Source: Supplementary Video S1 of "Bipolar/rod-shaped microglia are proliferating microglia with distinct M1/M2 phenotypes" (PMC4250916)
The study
The authors culture primary microglia from the cerebral cortex of postnatal day 1 to 3 C57BL/6 mice on dishes coated with poly-d-lysine and laminin. They scratch the coating with a P200 pipette tip before seeding the cells, and compare microglia in scratched and non-scratched areas.

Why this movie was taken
To follow live, untreated microglia on a scratched 35 mm dish in the first hours after seeding. It is a single greyscale view; no fluorescent marker is described. The methods give a Leica SP5 confocal microscope and one image every 5 min for more than 14 h. The printed clock (top right) runs from 0 to about 15 h 20 min; whether zero is exactly the time of seeding is not stated. The date and time are printed at top left. No scale bar is visible, and the position of the scratch is not labelled.

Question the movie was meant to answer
How do the positions and distribution of the microglia on the scratched dish change over time, if at all?

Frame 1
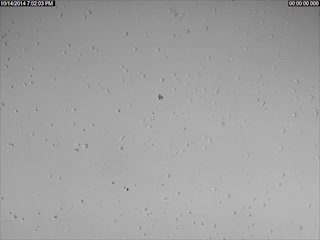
Microglia are the brain's resident macrophages. In tissue they survey their surroundings with motile processes, and actin-driven protrusion and adhesion turnover let them crawl toward damage. Here they have been taken from neonatal mouse cortex and must re-establish themselves on a dish, where poly-d-lysine holds cells by charge and laminin offers ligands for integrins. Because the scratch was made before seeding, it injured no cells, so any response should not depend on ATP or other signals leaking from cells torn by the tip. What remains is altered coating, exposed plastic and grooved topography. The movie asks whether cells redistribute relative to that altered surface; if they do, following them live can help separate migration from selective attachment or loss.

At clock zero, most cells are compact and rounded, with no clear long processes, as expected of recently plated cells that have not yet spread; a few look slightly elongated. They lie mostly as singles, with some pairs and loose groups, across the whole field. Density is uneven, but no obvious line or band of cells marks a scratch, which is probably just uneven settling. The few very dark bodies could be clumps or debris. Motility cannot be judged from one frame.

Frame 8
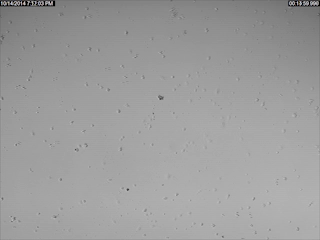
Most microglia stay anchored over the first 15 minutes while a few move. Of some 226 bodies that can be followed, about 18 shift by a cell diameter or more, most of them on the left half of the field, in mixed directions. About three quarters of those on the right, and the two very dark bodies, hardly move, so stage drift cannot explain this.

The moving cells remain small and compact, without clear long processes, so spreading is not needed for movement. Some may be crawling, with actin pushing the front forward and myosin contraction freeing the rear. A rounded cell that has barely gripped the coating can equally be rolled or nudged by slow convection in the medium, and this interval cannot tell the two apart. The stationary cells may be more firmly attached, less active or dead.

Combed, doubled outlines are blended successive time points, not divisions or new pairs. No band or cluster is emerging, so there is no visible response to a scratch.

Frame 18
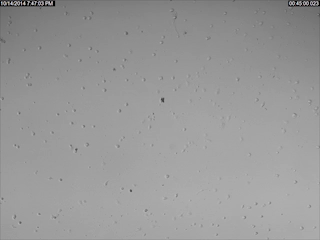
The microglia that move furthest now share a heading, so slow flow in the medium is probably carrying weakly attached cells. Nearly all runs longer than two cell diameters go from left to right and slightly downward, wherever the cell starts. On the left, one compact cell travels about four diameters this way past stationary neighbours, mostly in the first 15 minutes before slowing. A third dark body slides in along the same heading, darkens as if settling, and lodges by 00:30. Stops and starts probably reflect brief adhesion; coordinated crawling cannot be excluded, but independent crawling would scatter the headings.

Smaller moves differ from cell to cell. Several neighbours at the left edge draw into touching or nearly touching pairs, which could be chance encounters or weak attraction. Most cells remain rounded, so broad spreading has not begun. A fine strand beneath the upper cell group swings sideways, and could be a cellular process or a passive fibre.

Lower-right cells also rearrange, with the same heading, and the two original dark bodies shift slightly. Many right-hand cells stay fixed, and no accumulation along a line stands out yet.

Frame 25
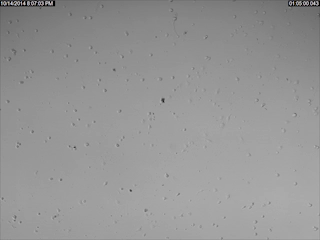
The microglia keep moving along a common heading, and their contacts look brief. On the left, one rounded cell travels four to five cell diameters, picking up speed midway and passing a neighbour without stopping. Higher up, another covers two to three diameters, then slows, and a larger body at the left edge, perhaps two or three cells together, moves in toward a neighbour. All three go rightward and slightly downward, like the earlier runs. Cells of different size moving in parallel without visible processes are more simply explained by slow flow over a surface they barely grip than by separate amoeboid crawling.

Some local moves do not fit that heading. In the group of near-touching cells, one edges outward while the touching pair below draws into a compact body and shifts the opposite way. Such small moves are the better candidates for the cells' own actomyosin activity, though a loosely tethered cell could also wobble. The separations weaken the case for strong mutual attraction.

Many cells on the right remain fixed. A loose diagonal row near the central dark body is no denser than other chance rows, so it cannot yet be read as a response.

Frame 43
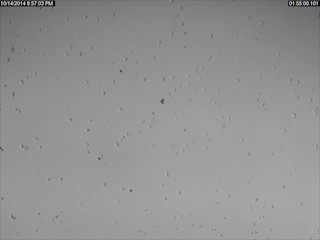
The microglia are now collecting along a diagonal file of single cells, running from below the central dark body up toward the upper right. A strip along it held about 15 bodies at the start, about 20 at 01:05 and about 25 now, and since about 01:30 no other strip of that width is as full.

Arrivals can be seen directly. One cell runs in from the left between 01:30 and 01:45 and lodges at the end of a short straight row. A dark body, perhaps a cell clump, covers about five diameters with a small companion between 01:15 and 01:25, then stops on the file's lower extension. Both follow the heading shared by the moving cells, so flow probably delivers them and the file holds them. A P200 scratch removes laminin from its track (PMC4917827), so an altered surface or groove edge could do this. The scratch is unmarked, so its match to the file is inferred. Attraction from a distance is not needed.

Most cells remain rounded, but one on the left holds still with a thin process or retraction fibre, hinting at firmer attachment.

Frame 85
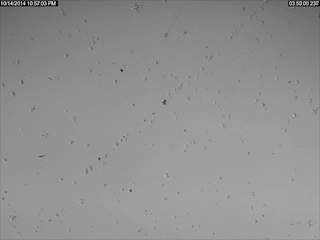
The microglia are extending the diagonal file, largely by delivery from the left. A small group crosses about ten cell diameters between about 02:05 and 02:35, lodges just beyond the dark body at the file's lower end, and stays as a pair. A rod, probably debris, enters and travels rightward for about 45 minutes, then stops well short of the file. A small dark particle and single cells run the same way. Over these two hours the shared heading swings by about 30 degrees, from slightly downward to slightly upward, for cells and faint particles together. Debris keeping pace with cells, and a heading that turns for all at once, point to slow flow in the medium as the main carrier.

Once on the file, members barely move, probably because adhesion there is firmer or an edge stops them. Toward the upper right, newcomers line up more closely with the same diagonal.

Cells on the left also make local moves: one pair drifts outward, then returns and passes its starting point, while the cell with the thin tail stays put. The streaked, multiple outlines are blended time points. Most cells remain compact.

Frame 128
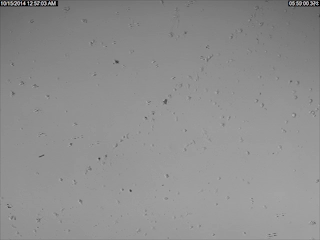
The microglia on the diagonal file hold their places: membership hardly changes over these two hours, though toward the upper right a loose group settles into a short, touching row along the diagonal. Upstream, freed cells still run in parallel, now rightward and upward, with almost no scatter in heading.

One microglia at upper left behaves differently and appears to handle a dark body. The cell moves up beside it by 04:50, when the body is still fixed, and overlaps it by about 05:05. By 05:15 the body has shifted with the cell against it, and they creep about two cell diameters to the upper left, away from the common heading. Flow alone would not do this, so the cell has probably gripped the body and is pulling it with actin-driven force, or has begun to engulf it; uptake is not resolved.

Elsewhere on the left, touching cells separate by about 05:10, and a cell fixed for more than an hour leaves its place, so anchorage off the file remains reversible. The rod only pivots, which shows that it is stuck, not that flow has stopped.

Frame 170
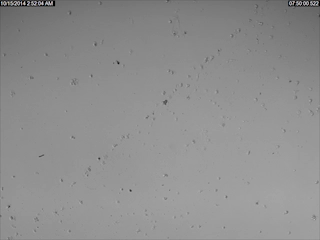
The microglia now show a longer-lasting contact. On the left, two cells join by about 07:10, a neighbour has merged with them by 07:35, and from about 07:30 the group moves five to six cell diameters to its place at 07:50. Membrane adhesion probably holds them together. Their heading matches that of single cells, so the clump is most simply carried or rolled by slow flow; the nearby rod and stationary cell stay put because they are attached. The group's speckled outline comes from time blending, so its cell number is uncertain.

Farther up, a cell lying just off the file slides onto its upper end by about 06:30 and stays, again fitting local retention.

On the right, a different process appears. A strongly refractile stationary cell turns into a pale remnant in one 5-minute step, near 07:20, without leaving its place. This could be membrane rupture and death, or very abrupt flattening, and no marker separates them. Stillness on this dish is therefore not proof of healthy adhesion.

The ground left of the file is emptier. Most cells remain compact.

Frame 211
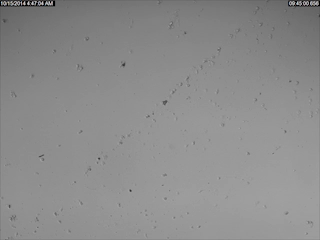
The microglia add a pair to the file in view. Lying just left of its upper half, the pair crosses about three cell diameters, joins the line by about 08:30 and stays. Its path slopes down toward the file, some 50 degrees off the upward heading shared by drifting cells, so crawling or a pull through contacts is more likely here than elsewhere. A cell beside the central dark body also shifts onto the line, leaving this stretch straighter. Net membership changes little. Retention at the file remains the simplest account; attraction from a distance is not needed.

Off the file, the travelling group touches a stationary cell near 07:55 and stalls. The touched cell comes free, moves with the common heading to the dark body at upper left, and reaches it by 08:30. The two then turn and shift together, and by 09:25 the dark material overlaps the cell, consistent with gripping or phagocytosis, though internalisation is not resolved. Late on, another cell reaches the rod.

Several stationary cells, mostly on the right, abruptly turn pale in place, probably by rupture or sudden flattening.

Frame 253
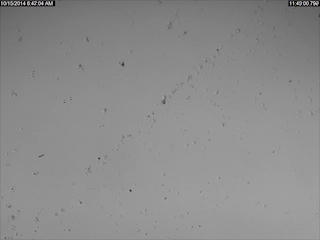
The microglia show one complete delivery to the file. The cell at the rod leaves by 09:55, runs about 27 cell diameters along an almost straight path, and reaches the central dark body by about 11:20, where it stops. If bodies are about 10 µm, that is near 3 µm/min. Primary microglia in another culture averaged about 0.1 µm/min in an open chamber and reached at most 0.66 µm/min in microchannels (PMC3853476), so crawling alone is an unlikely explanation. Two other cells farther left take parallel paths: one covers about six diameters by 11:15 and then pauses, and another appears near 11:05 and covers about six in 20 minutes. Shared heading, straight paths and pauses fit flow plus intermittent sticking, not search by random crawling.

Along the file's upper half, members barely move for two hours, so it acts as a local trap. The rod remains, so that contact brought no visible engulfment.

On the right, three compact cells turn pale within minutes of each other, around 09:50 to 10:00, leaving faint remnants. Death or sudden flattening fits better than departure.

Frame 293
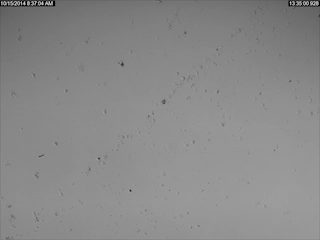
The microglia are still being delivered to the file, and some then slide along it. The cell that joined the central dark body comes off at about 12:10 and moves about five diameters up the file's left flank, reaching a crowded stretch by 12:45. Its path turns parallel to the file, steeper than the common heading, so an edge or neighbouring cells probably guide it; retention limits crossing more than sliding.

A second cell enters from the left just before 11:45, runs with the common heading, meets a stationary cell at about 12:20 without staying, reaches the file's flank by 12:50 and touches the same crowded stretch by about 13:05. A smaller body ahead of it arrives near 12:35. Most other members barely shift.

Farther left, another cell reaches the anchored cell below the rod by 12:55 and stays through 13:35, so contact lifetime varies, probably with local adhesion. A further one touches the rod and continues, covering roughly a dozen diameters in 40 minutes. Its heading matches the rest, and its neighbours stay put because they are attached, so slow flow remains the better explanation. The rod again prompts no visible engulfment.

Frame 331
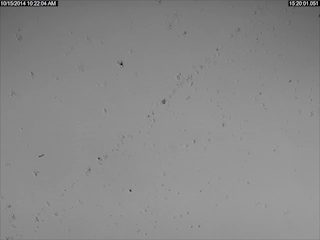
The microglia are still adding to the diagonal file at the end of the movie. The cell that passed the rod crosses the sparse left ground, slides past the stationary cell on its way at about 14:05, lies just left of the file by 14:30, then follows the file's flank and reaches the crowded stretch by about 15:05. Another cell takes a parallel heading and reaches the upper-left dark body by 14:05. Two straight, parallel tracks at similar speed again suggest slow flow carrying weakly attached cells, with the file and other anchored bodies stopping them.

On the file's upper half, the newcomer and its neighbours form a compact group. Most established members barely shift. Not all need be healthy: beside and on the file, two compact cells turn pale in place between about 14:10 and 14:30, perhaps by rupture or sudden flattening. Most cells stay compact; one at upper left elongates slightly, perhaps beginning to polarise.

Overall, the movie best supports delivery from one side plus partial local retention. Active crawling may add to this near the file, but attraction by the scratch remains unproven.

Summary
Newly plated microglia must grip the dish before they can crawl well. At clock zero most are compact and scattered, with no obvious line. Within the first hour the cells that travel furthest, mainly on the left, share a heading, from left to right. That heading turns by some 40 degrees over the first hours, for cells, clumps and faint particles alike, and a rod of probable debris enters along it. Slow flow carrying weakly attached cells is therefore the likeliest cause of most long runs.

By about 01:30 a diagonal file is denser than any other strip of its width. It grows from about 15 bodies at the start to about 25 by 01:55 and about 33 at the end. Arrivals are seen directly: a small group at 02:05 to 02:35, a pair at about 08:30, and one cell that runs from the rod at 09:55 to the file by 11:20. Retention is partial: that cell comes off the dark body at about 12:10 and slides along the file to a crowded stretch.

The simplest account is delivery from one side plus local trapping, by altered adhesion or a groove edge. Active crawling probably contributes to short moves and to handling of a dark body.

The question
Yes, the distribution changes. Scattered microglia become partly arranged in a diagonal file, most rapidly in the first two hours, and detected bodies to its left fall from about 80 to about 36. The file gains far fewer than that, so many cells must leave the view, lose contrast or die.

The movie answers the descriptive question clearly, but shows a scratch response only partly. The scratch is unlabelled, there is no unscratched field, and the shared heading means that moving toward the file is not evidence of attraction. The companion movie also shows shared, turning headings in its early hours. Speeds near 2 to 3 µm/min, if bodies are about 10 µm, exceed those measured for crawling primary microglia (at most 0.66 µm/min, PMC3853476).

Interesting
1. The file stops cells that pass freely over the ground upstream of it. A P200 scratch removes laminin (PMC4917827), so exposed plastic or a ridge could be the trap. I am confident of the shared heading, moderately so of flow. Beads, fixed cells and cytochalasin D, with the dish rotated, would separate flow from crawling; grooves cut before coating would separate relief from laminin loss.

2. One microglia at upper left contacts a dark body and moves with it against the common heading (about 04:50 to 05:55), and another does so later (08:30 to 09:25), yet contacts with the rod prompt no visible uptake. Cells may discriminate between targets. Confidence is low to moderate; pH-sensitive dye on debris, inert beads and cytochalasin D would test it.

3. Dozens of stationary cells, mostly on the right and most often between about 6 and 12 h, lose contrast within 5 to 10 minutes and leave a pale remnant. Rupture is my guess; abrupt flattening is possible, and focus drift would not pick out single cells. Some happen on the file, so a still member may be dead. A membrane-impermeant viability dye would decide.

